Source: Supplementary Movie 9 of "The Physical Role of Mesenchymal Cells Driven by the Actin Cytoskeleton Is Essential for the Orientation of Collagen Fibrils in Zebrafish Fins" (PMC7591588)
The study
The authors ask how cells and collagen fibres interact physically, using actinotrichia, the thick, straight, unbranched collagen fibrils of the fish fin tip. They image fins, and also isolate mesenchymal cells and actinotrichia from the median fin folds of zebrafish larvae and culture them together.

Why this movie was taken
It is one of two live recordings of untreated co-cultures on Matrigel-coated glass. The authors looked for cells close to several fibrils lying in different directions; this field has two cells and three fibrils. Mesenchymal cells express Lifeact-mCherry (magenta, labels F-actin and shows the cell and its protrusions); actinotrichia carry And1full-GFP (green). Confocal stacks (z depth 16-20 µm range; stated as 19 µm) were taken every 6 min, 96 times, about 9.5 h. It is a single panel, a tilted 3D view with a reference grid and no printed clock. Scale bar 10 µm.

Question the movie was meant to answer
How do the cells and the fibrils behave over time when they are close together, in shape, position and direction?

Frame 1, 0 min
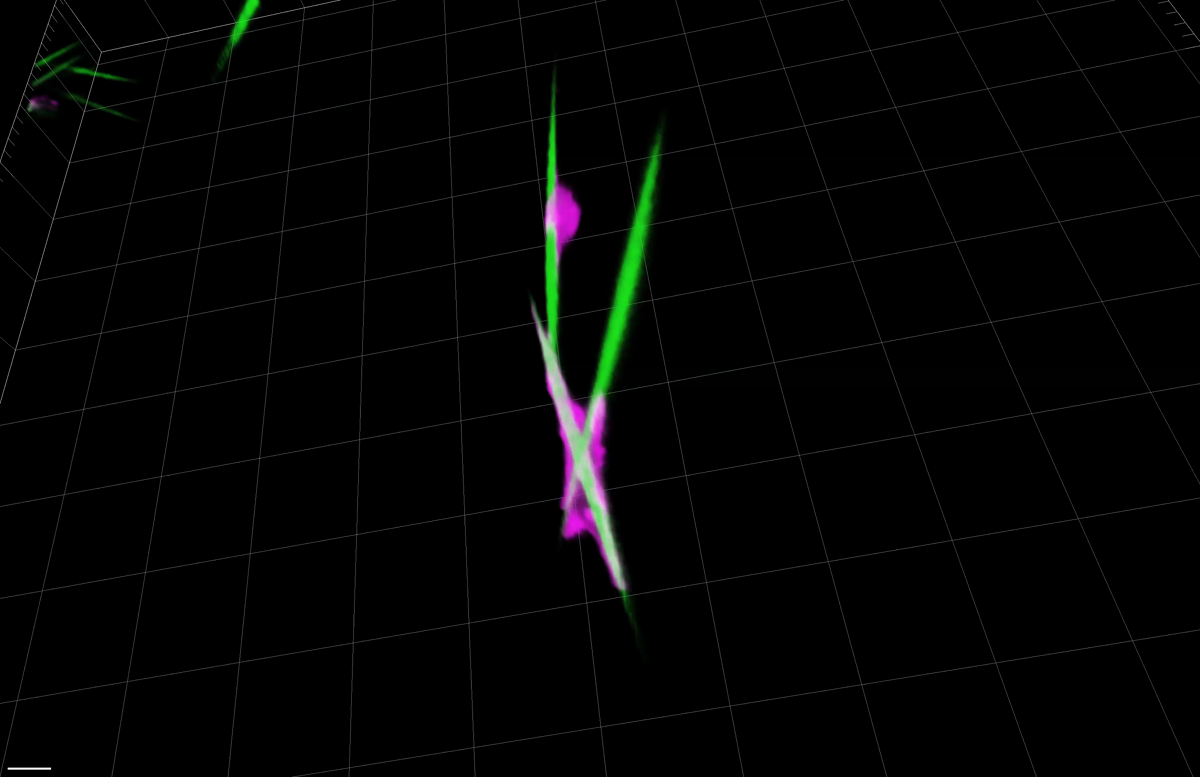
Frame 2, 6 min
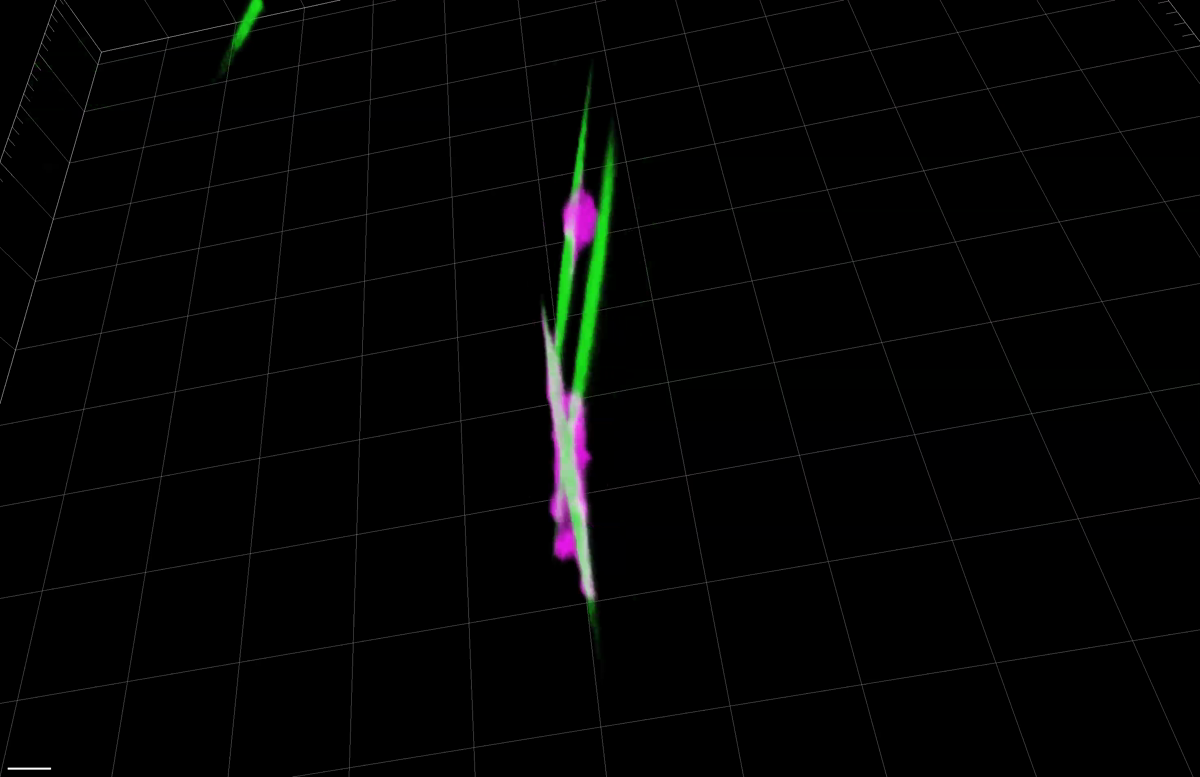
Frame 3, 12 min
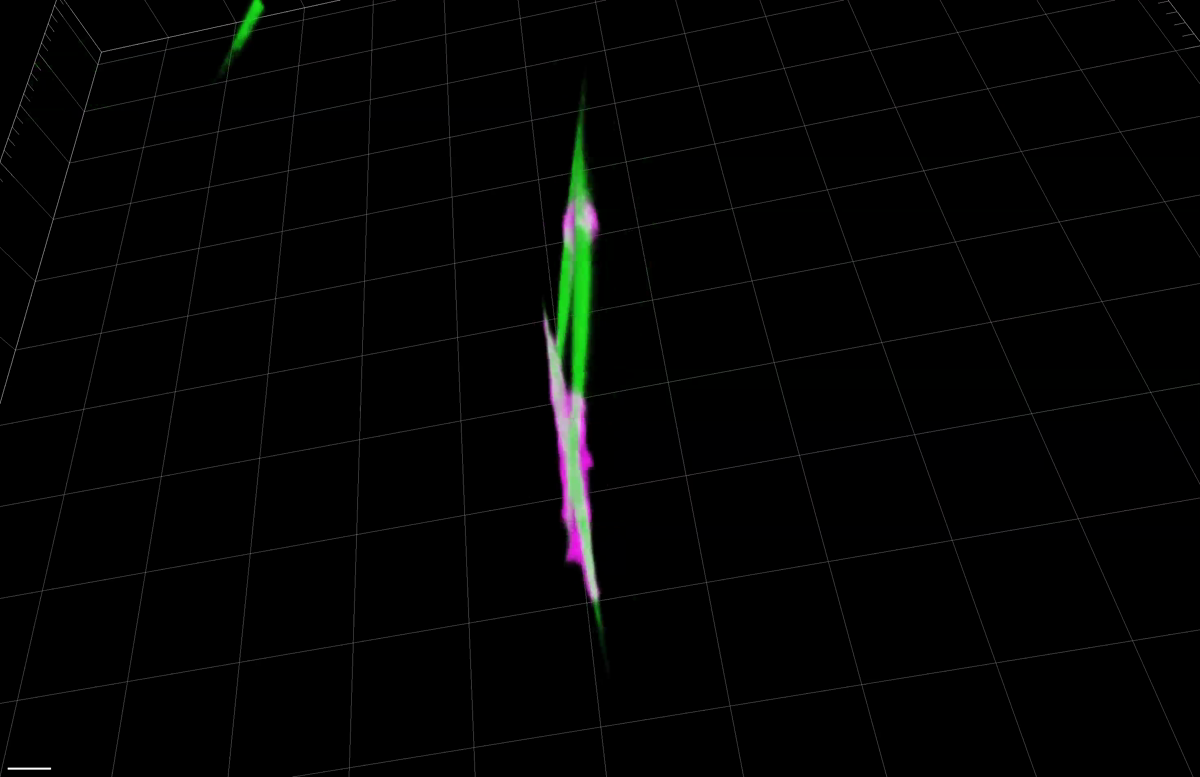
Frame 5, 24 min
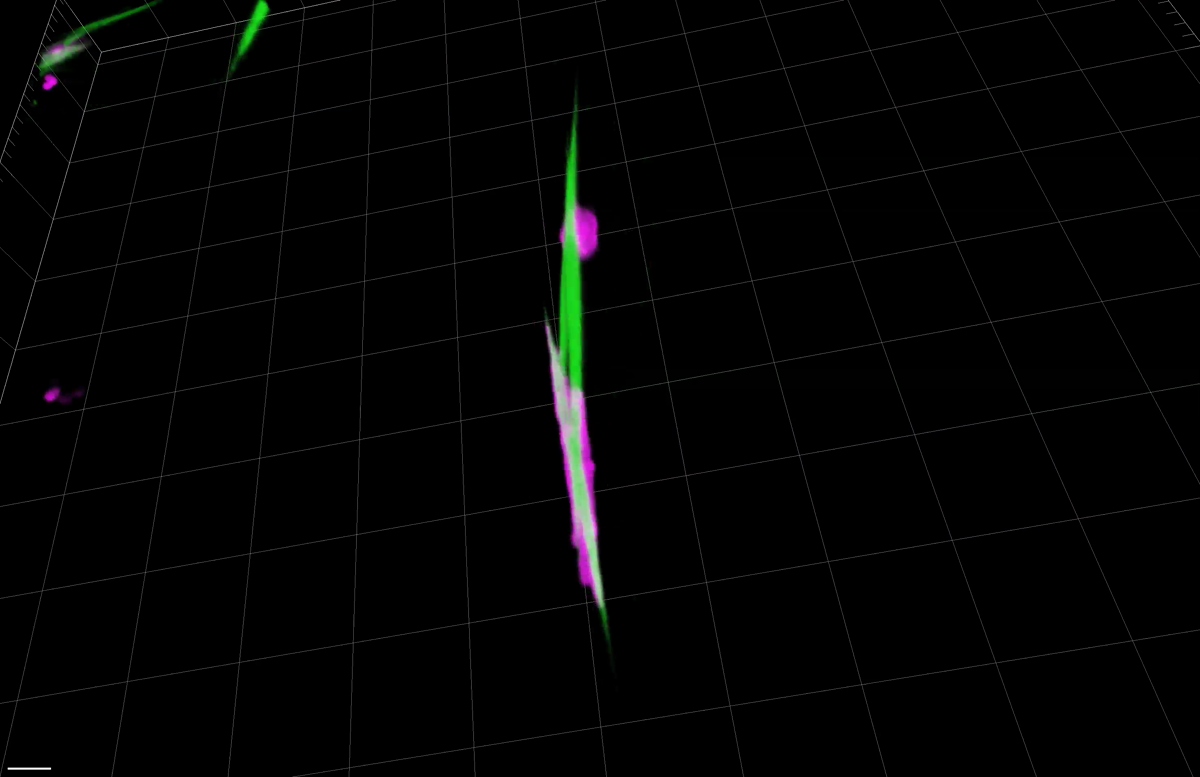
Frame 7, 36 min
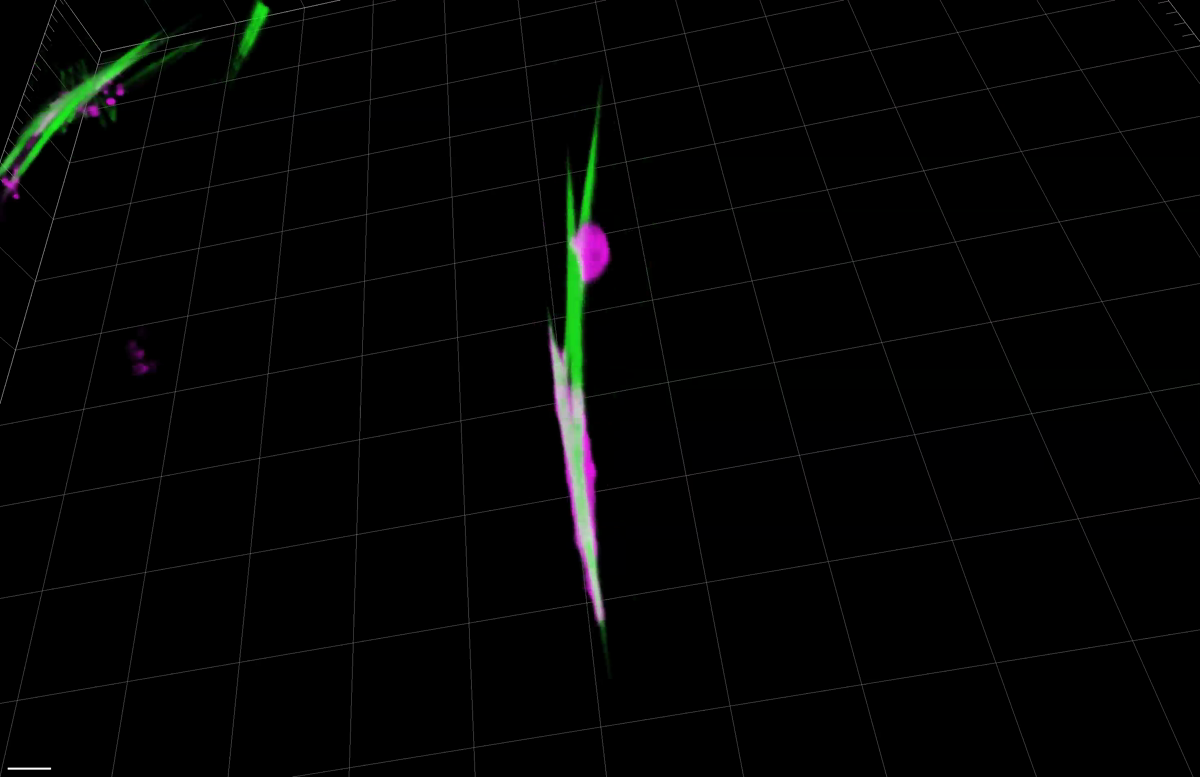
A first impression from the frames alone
One cell closes an X of stiff collagen rods within minutes, and the fibrils end up near-parallel. Frames: the X angle at the lower cell falls by nearly half in the first 6 min. By 24 min the long rods form almost one bundle, and overall alignment persists to 564 min. The rods stay nearly straight, so small shortening near the crossing is amplified at the far tips. The branched cell narrows at the same time. Inference: lateral actomyosin shortening of a cell adhering to two rods acts like a hand closing scissors. Cells would then actively order actinotrichia as well as follow them. In the companion recording the rods closed only after about 7 h, as the cell's Lifeact spread onto the second rod, so the trigger may be cell contact with both rods. No force measurement or cell-free control exists here.

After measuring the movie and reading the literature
Fin cell closes crossed collagen rods within minutes
In both live recordings (2 of 2), a fin cell gripping two crossed collagen rods is followed by a rapid closing of the rods, which the source paper already reports in outline, although I found no plot there of how abruptly they move.

The movies cannot test the cause: there is no live cell-free crossing, no inhibitor and no force measurement. What they show is motion.

Actinotrichia are stiff collagen rods. At the first frame the lower cell is X-shaped, with arms on a short rod (A) and a long rod (B). Corrected for the tilted view, the A-B angle is 27, 15 and 10 degrees at 0, 6 and 12 minutes. In the first step the rods turn in opposite directions, so camera or whole-assembly rotation cannot explain it. One fibril without a visible cell in the same field turned at most 2.3 degrees per step. Rod B also shortens in projection, so some z tilt is possible, but too little to remove the closure.

The first reader overstated one point. Of the two pairs sharing rod A, one closed quickly. The third rod kept 13-14 degrees to A, while B became parallel to it and passed it; complete order took about four hours. The cell narrows too, but since it coats both rods this is partly a consequence of closing.

The companion movie supplies one before-state. With the cell along one rod, the angle widens from 52 to 72 degrees. At 246-252 minutes the cell grows an X onto the second rod, and the angle drops 17 degrees in one step, against an earlier step SD of 1.6. Both strong closing phases (2 of 2) coincide with arms beside rod 1, with a plateau of about 100 minutes and fewer arms between them. Evidence against a simple trigger: slow closing begins before arms are detected, the angle once reopens by 5 degrees with arms present, some plateau arms do nothing, and in the largest step only rod 2 turns. Coverage-driven zippering may contribute late, though the second phase starts before rod 2 is much covered.

The best explanation is active pulling by a cell gripping both rods (about 80%); lateral actomyosin shortening as the main drive is inferred (about 60%). The source paper already reports this for both recordings, shows this field at 0, 30 and 300 minutes, and finds no rise in aligned fibrils in cell-free culture or under cytochalasin D, a Rho inhibitor or blebbistatin. Transverse pulling and bundling is also known for platelets on fibrin.

What I did not find in print is the timing. The paper calls the decrease gradual and dates the second hold to 430 minutes; the movie shows an earlier grip, a sudden drop, a plateau and a second closing. That rests on one rod pair and is a detail to test in many fields, not a new finding.

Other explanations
1. View or bulk-rotation artefact: under 2%. Static grid, rectified angle, opposite turning; Fig. 4C from another viewpoint shows the closure by eye. z tilt remains unmeasured.
2. Protrusive or adhesive zippering: about 35% as the main drive. For: in Video_8's last phase coverage of rod 2 rises 0.24 to 2.03 units as the angle falls 26 to 6 deg, and arms accompany both phases. Against as sole cause: the angle had already fallen 36 to 26 deg at frames 69-73 with coverage 0.16-0.24.
3. Passive drift or collision: about 12%. For: Video_8 rod 2 drifts about 20 deg over 84 min before the grip. Against: 12 deg in 6 min with opposite turning; one cell-free fibril in the field turned at most 2.3 deg per step.
4. Upper cell pulls B toward C: about 10%. No bridge at frame 1, but B ends parallel to C rather than A.
5. Spontaneous fibril sticking: about 3%; cell-free counts stay flat. (Rivals 2-4 can combine.)

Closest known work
PMC7591588 (source, opened): same movies, same claim, cell-free and inhibitor counts; left over is only the timing (an early grip, a sudden drop, a plateau, a second closing). PMC5668372 (platelets on fibrin, opened): filopodia extend and retract, pull fibres transversely and bundle them by actomyosin; differs in flexible, kinking fibrin rather than rigid rods. PMC11409509 and PMC13573005 (opened at search passages only): actinotrichia dynamics and actinodin function; no two-rod closing found there. PMC9455874 (abstract only): protrusive versus adhesive zippering in phagocytosis.

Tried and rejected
Perspective as cause (rejected). Upper-cell bridge to B at frame 1 (none seen). The reader's statement that the companion rods closed only after about 7 h (rejected: first closure about 4.2 h; 7 h is the second). No cell-free control: true of the movies, false of the paper. Cell narrowing as independent proof of force (dropped: partly circular). A first run of the arm test failed on a column error and was repeated. Video_8 coverage after frame 86 and crossing positions after frame 88 discarded because the line fits merge. Whole-cell size in Movie 9 after about frame 45 unusable because cells merge or fragment under threshold. Not testable here: true 3D angles, a live cell-free crossing, live myosin or integrin inhibition, many fields.

